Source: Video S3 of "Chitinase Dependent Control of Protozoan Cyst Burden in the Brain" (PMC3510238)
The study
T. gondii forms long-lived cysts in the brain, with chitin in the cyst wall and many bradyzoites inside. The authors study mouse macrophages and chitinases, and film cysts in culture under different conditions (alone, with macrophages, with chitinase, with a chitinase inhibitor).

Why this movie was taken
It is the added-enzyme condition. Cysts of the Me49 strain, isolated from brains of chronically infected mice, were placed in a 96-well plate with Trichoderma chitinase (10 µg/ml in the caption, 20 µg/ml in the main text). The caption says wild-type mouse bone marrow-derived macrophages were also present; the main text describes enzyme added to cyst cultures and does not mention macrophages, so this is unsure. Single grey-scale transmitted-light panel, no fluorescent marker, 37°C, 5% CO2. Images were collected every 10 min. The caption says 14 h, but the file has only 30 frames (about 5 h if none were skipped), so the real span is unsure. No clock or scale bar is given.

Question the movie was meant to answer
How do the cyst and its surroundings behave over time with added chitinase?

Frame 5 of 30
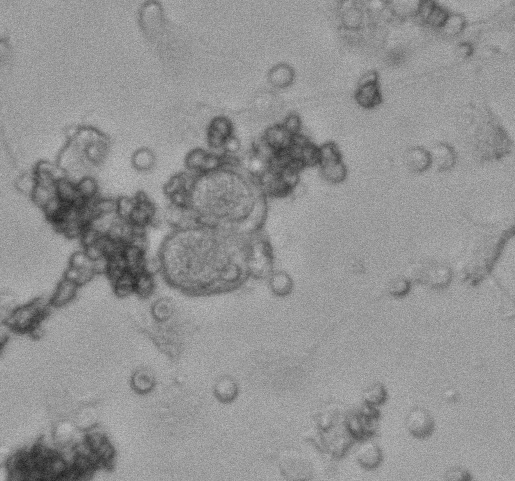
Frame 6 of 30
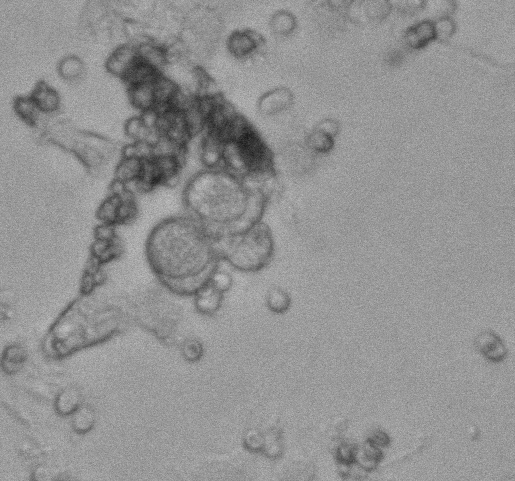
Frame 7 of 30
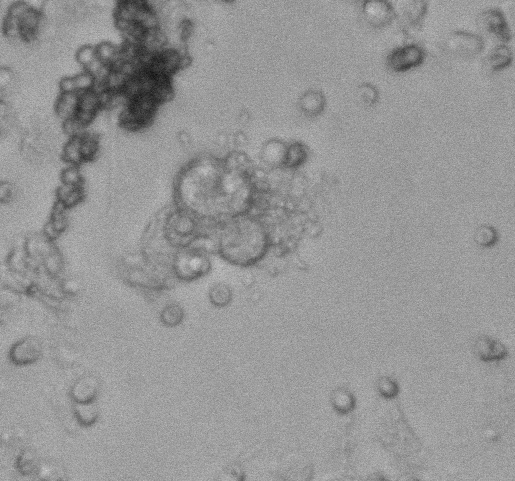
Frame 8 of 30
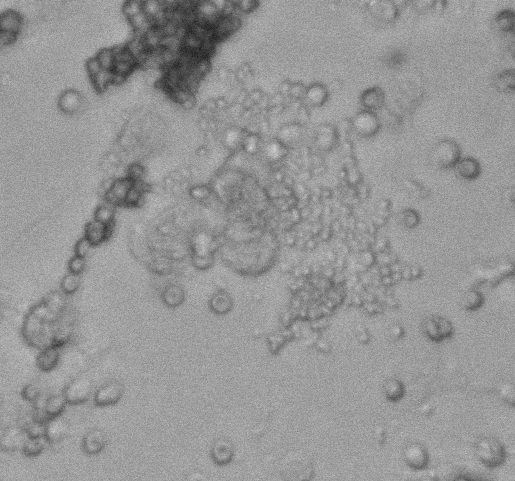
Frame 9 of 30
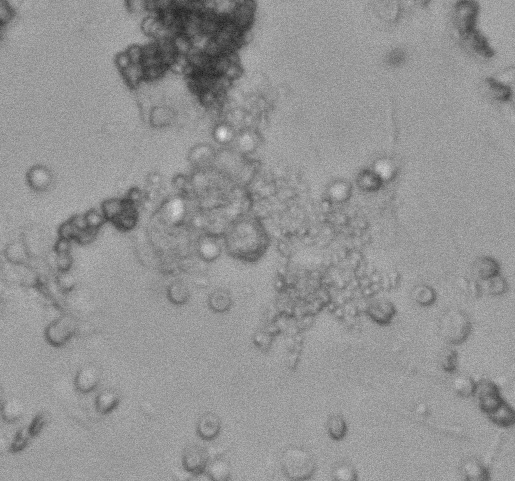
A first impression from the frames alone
The inner core boundary seems to fail before the outer envelope, so rupture may have two steps. In frame 6 the upper body has a sharp granular core inside a clear crescent bounded by an outer membrane. In frame 7 the core margin and crescent are gone, but one rounded outline remains. By eye it is wider than the old core and close to the old envelope, and it holds bright, uneven patches. That outline is lost only in frame 8, when many small bodies lie outside. A core wall failing inside an envelope that still holds would give this order. It matters for mechanism: added chitinase must cross any host membrane outside the wall before it can cut the wall. An inner barrier failing first would imply a leaky envelope, a factor from inside, or an envelope that is itself the wall-bearing layer. Rotation or focus could hide the core margin, and a small leak is already visible in frame 7.

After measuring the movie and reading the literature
Cyst bursts inside clinging cells; two-step rupture not shown
In the one cyst filmed bursting with added enzyme and macrophages, a rounded outline remains for one more picture, but material is already outside by then, and the outline is more likely a clinging host cell than a second cyst layer that breaks later.

What this movie cannot test comes first. Nothing in it is labelled, only one rupture is seen, and it falls within one interval of about 10 minutes. Which layer broke, who owns the outline, and whether the enzyme acted directly are all untested.

Part of the observation holds. In frame 6 the upper body has a granular core 54 px across, off-centre in a 70 px outline. In frame 7 one strong 68 px outline remains and no comparable inner rim can be traced. Overall sharpness barely changes. The size match is a real point in the first reader's favour.

The proposed order does not follow. Granular material already lies outside in frame 7: texture beside the cyst goes 1.87, 4.00, 5.77 in frames 6 to 8. No frame shows the inner boundary lost while the outer one holds everything in. A second granular body also disappears between frames 6 and 7. It may have supplied that debris, which keeps the two-step reading alive for the upper body. Rounded outlines are faint in frames 8-9 and distinct again in 11-18, though bodies cannot be followed individually.

The envelope looks more like clinging cells. It is absent or thin in frame 1, a cap with bright vesicles in frame 3, and on other sides later. Figure 4B, which shows this cyst, is labelled as containing macrophages. The single cyst in S2, without macrophages, shows no separate clear cap in 12 of 12 sampled frames, only a faint blurred halo. Caps occur before breakdown in S4 and without rupture in S5.

S10 tests the principle with green macrophages and red parasites. As the red peak drops from 215 to 73 (frames 7-11), green around the cyst stays above the median of random positions in every one of 16 frames. Against this, that green also falls by more than half from the start, 8-16% of random rings equal it in frames 10-13, and S10 has no added enzyme.

Host cells outlasted cyst contents in 2 of the 3 opened movies with breakdown (S4, S10; S6 unclear). Inner-before-outer failure appeared in 0 of 5.

I put adherent cells at about 65%, a body swap or rotation at 17%, and a true two-step rupture at 8%. The source reports rupture and release and omits frames 3-7 from its figure; Fig S7 adds only survival bars. Apart from the source, PMC8683080 is nearest: trypsin opens cysts and matrix dissipates. Only an untested layer order would be new.

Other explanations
1. Identity swap or rotation: the frame 7 outline is another body, such as a separate macrophage or a rotated or swollen core, about 17%. For: three large bodies in frame 6, two in frame 7; lower-left core is 60 px; large movement. Against: close size and position match to the upper envelope.
2. True two-step rupture, inner first within an outer layer that still holds, about 8%. For: 70.0 versus 68.3 px and weak inner rim. Against: debris outside in the same frame; envelope mobile and partial. The debris could come from the other body, so this is not excluded.
3. Wall and outer membrane open together at one site, emptied shell stands briefly, about 6%. For: debris mainly on one side. Against: no distinguishing label; cap-like envelope.
4. Core still present but hidden by local focus, about 4%. For: weak inner path and granular central patch. Against: sharp outer rim and similar global sharpness.

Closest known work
Nearest: PMC3510238 (opened), the source itself: same cyst, rupture and bradyzoite release with macrophages present. What is left as new is only an untested order of layers.
PMC8683080 (opened, passages): trypsin opens cysts in live imaging and a matrix mCherry dissipates rapidly. Same: enzyme-driven opening. Differs: other enzyme, in vitro cysts, no wall-versus-membrane order in passages read.
PMC6968655 (opened, passages): wall forms beneath the cyst membrane; mature membrane described as non-continuous. Bears on the premise of a sealed outer membrane; not a rupture study.
PMC3873430 (opened, passages): Δcst1 brain cysts break on homogenising; WT wall 153 ± 28 nm. Mechanical, not live order.
PMC11140023 (opened, passages): parasite chitinase-like protein; cites the source; no layer-order imaging in passages read.
PMC6751312 (not opened): cyst membrane permeability.
Five searches returned no inner-before-outer report.

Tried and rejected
Texture window of a check contaminated by free cells; replaced in a check. Lower-left window of a check contaminated by dark clumps; not used. Whole-frame differences show no repeated frame but cannot date rupture. Per-sector radial minima ambiguous; replaced by rim tracing, whose frame 12 trace failed and is not used. S10 sector counts in a check had no null; random-ring control added, where random rings score a median 3-7 of 12, so sector counts alone are weak. First script failed.

